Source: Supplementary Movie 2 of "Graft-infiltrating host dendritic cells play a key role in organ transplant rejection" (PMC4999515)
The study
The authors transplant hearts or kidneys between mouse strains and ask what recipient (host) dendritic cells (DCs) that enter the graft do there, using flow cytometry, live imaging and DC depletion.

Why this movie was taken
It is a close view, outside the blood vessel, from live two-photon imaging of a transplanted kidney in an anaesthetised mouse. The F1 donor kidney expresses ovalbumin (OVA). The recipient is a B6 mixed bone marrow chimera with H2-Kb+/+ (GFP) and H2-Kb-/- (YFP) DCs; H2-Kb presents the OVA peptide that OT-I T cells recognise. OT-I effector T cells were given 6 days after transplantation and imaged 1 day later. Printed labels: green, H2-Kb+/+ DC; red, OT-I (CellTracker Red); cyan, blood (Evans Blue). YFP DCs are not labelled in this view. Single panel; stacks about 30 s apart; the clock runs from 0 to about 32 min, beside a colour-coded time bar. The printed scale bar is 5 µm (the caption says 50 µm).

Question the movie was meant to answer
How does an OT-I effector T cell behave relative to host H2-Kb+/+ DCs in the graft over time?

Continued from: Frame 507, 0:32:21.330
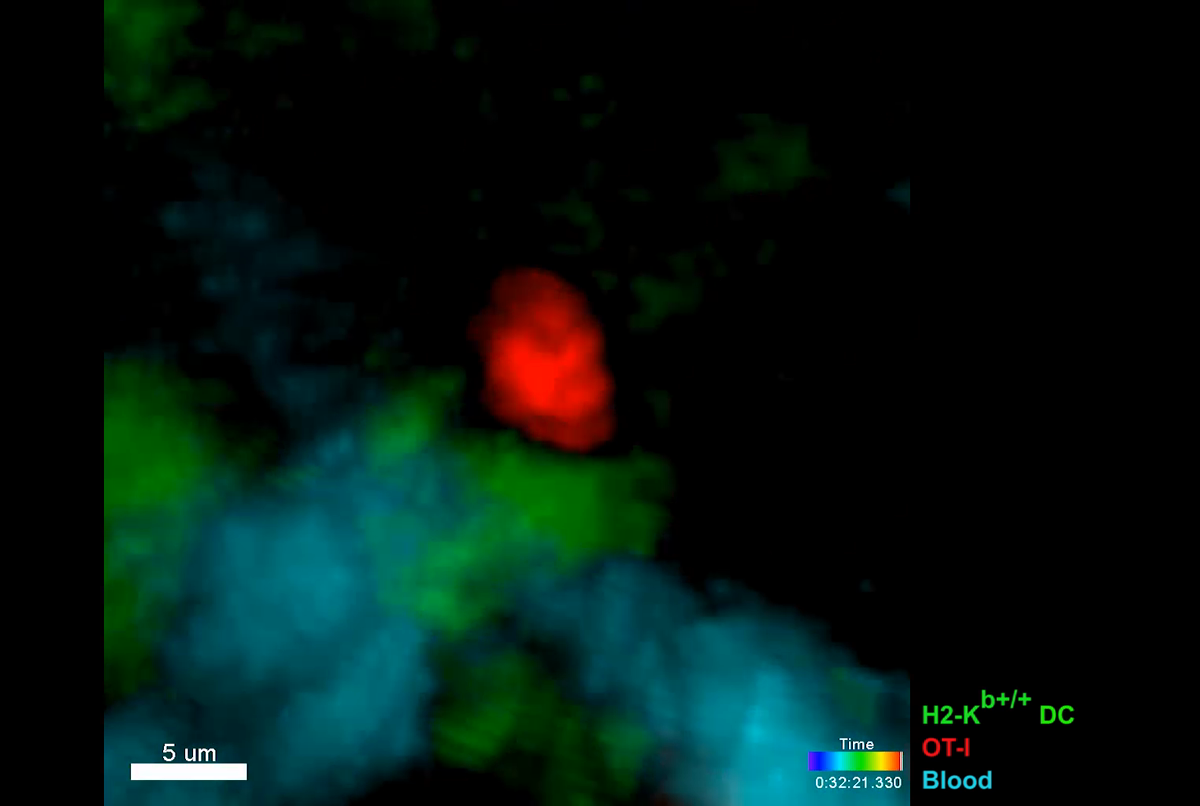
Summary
An effector CD8 T cell searches tissue by crawling across cells that may display its peptide; recognition can strengthen adhesion and slow it. Here one OT-I cell begins beside a GFP-positive H2-Kb+/+ DC, separated by a thin gap, and closes on it by about 1:05. Its edge then stays within about 1 µm of that DC's GFP for all 32 min. It does not freeze: it crosses from the DC's flank to its upper end four times (3:50, 9:52, 20:17 and by 26:19) and returns to the flank three times (7:07, 12:03, 23:01). Crossings of about 3–5 µm in 1–1.6 min alternate with slow phases, the longest from about 12:36 to 18:38. Most crossings start with a new lobe or arm into which the body follows, probably through actin protrusion and myosin contraction. The cell finishes end-on above the DC at 32:21, with a thin dark line between them. No departure or clear handover to the farther DC is seen.

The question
The OT-I cell stays with its H2-Kb+/+ DC throughout, reshaping and moving back and forth along it rather than passing by or stopping firmly. Its centre averages about 1.7 µm/min, and about two thirds of its steps fall below 2 µm/min, a cut-off used for arrest in infected spleen (PMC3063765). Over six minutes it is typically displaced only about 2 µm, like the DCs in the companion wide view, whereas OT-I cells tracked there are typically displaced 5–6 µm. The movie answers the behavioural question clearly for this pair, but explains the cause only partly. The frames at 0:00, 7:07, 13:09, 21:56 and 32:21 show the continuing association; 12:03 and 23:01 show the returns. Contact often looks partial, and the GFP sometimes parts into two bodies (16:27–20:17), so the 'one DC' may include a close neighbour. Retention fits antigen recognition, but confinement or antigen-independent adhesion could also produce it; in infected spleen, effector CD8 cells slow through both antigen-dependent and antigen-independent effects (PMC3063765). With one selected T cell, no visible H2-Kb-/- DCs and no signalling reporter, H2-Kb dependence is untested.

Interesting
1. The OT-I cell repeatedly reverses, sometimes turning an apparent rear into a front (9:52–12:03). This could mean intermittent receptor signalling through mobile contacts, known as kinapses, or turning at tissue barriers. I am confident of the reversals, not the cause. Calcium and F-actin reporters, with H2-Kb or LFA-1 blockade, could separate these.

2. The near DC keeps its GFP and shows no obvious fragmentation after 32 min beside an effector cell that could be cytotoxic; its one large GFP loss (to 18:05) reverses as plasma dims, so depth change probably caused it. It may resist killing, receive weak signals or die later. Survival during the movie is fairly secure, the reason speculative. Longer imaging with a caspase reporter, comparing perforin-deficient OT-I cells, would test this.

3. GFP often fades where the T cell arrives and returns where it leaves (12:03, 23:01, 25:46). The T cell may displace thin DC processes, but masking is at least as likely: almost no GFP shows beneath the T cell at any time. I have low confidence in displacement; finer z-sampling with a membrane reporter could distinguish them.

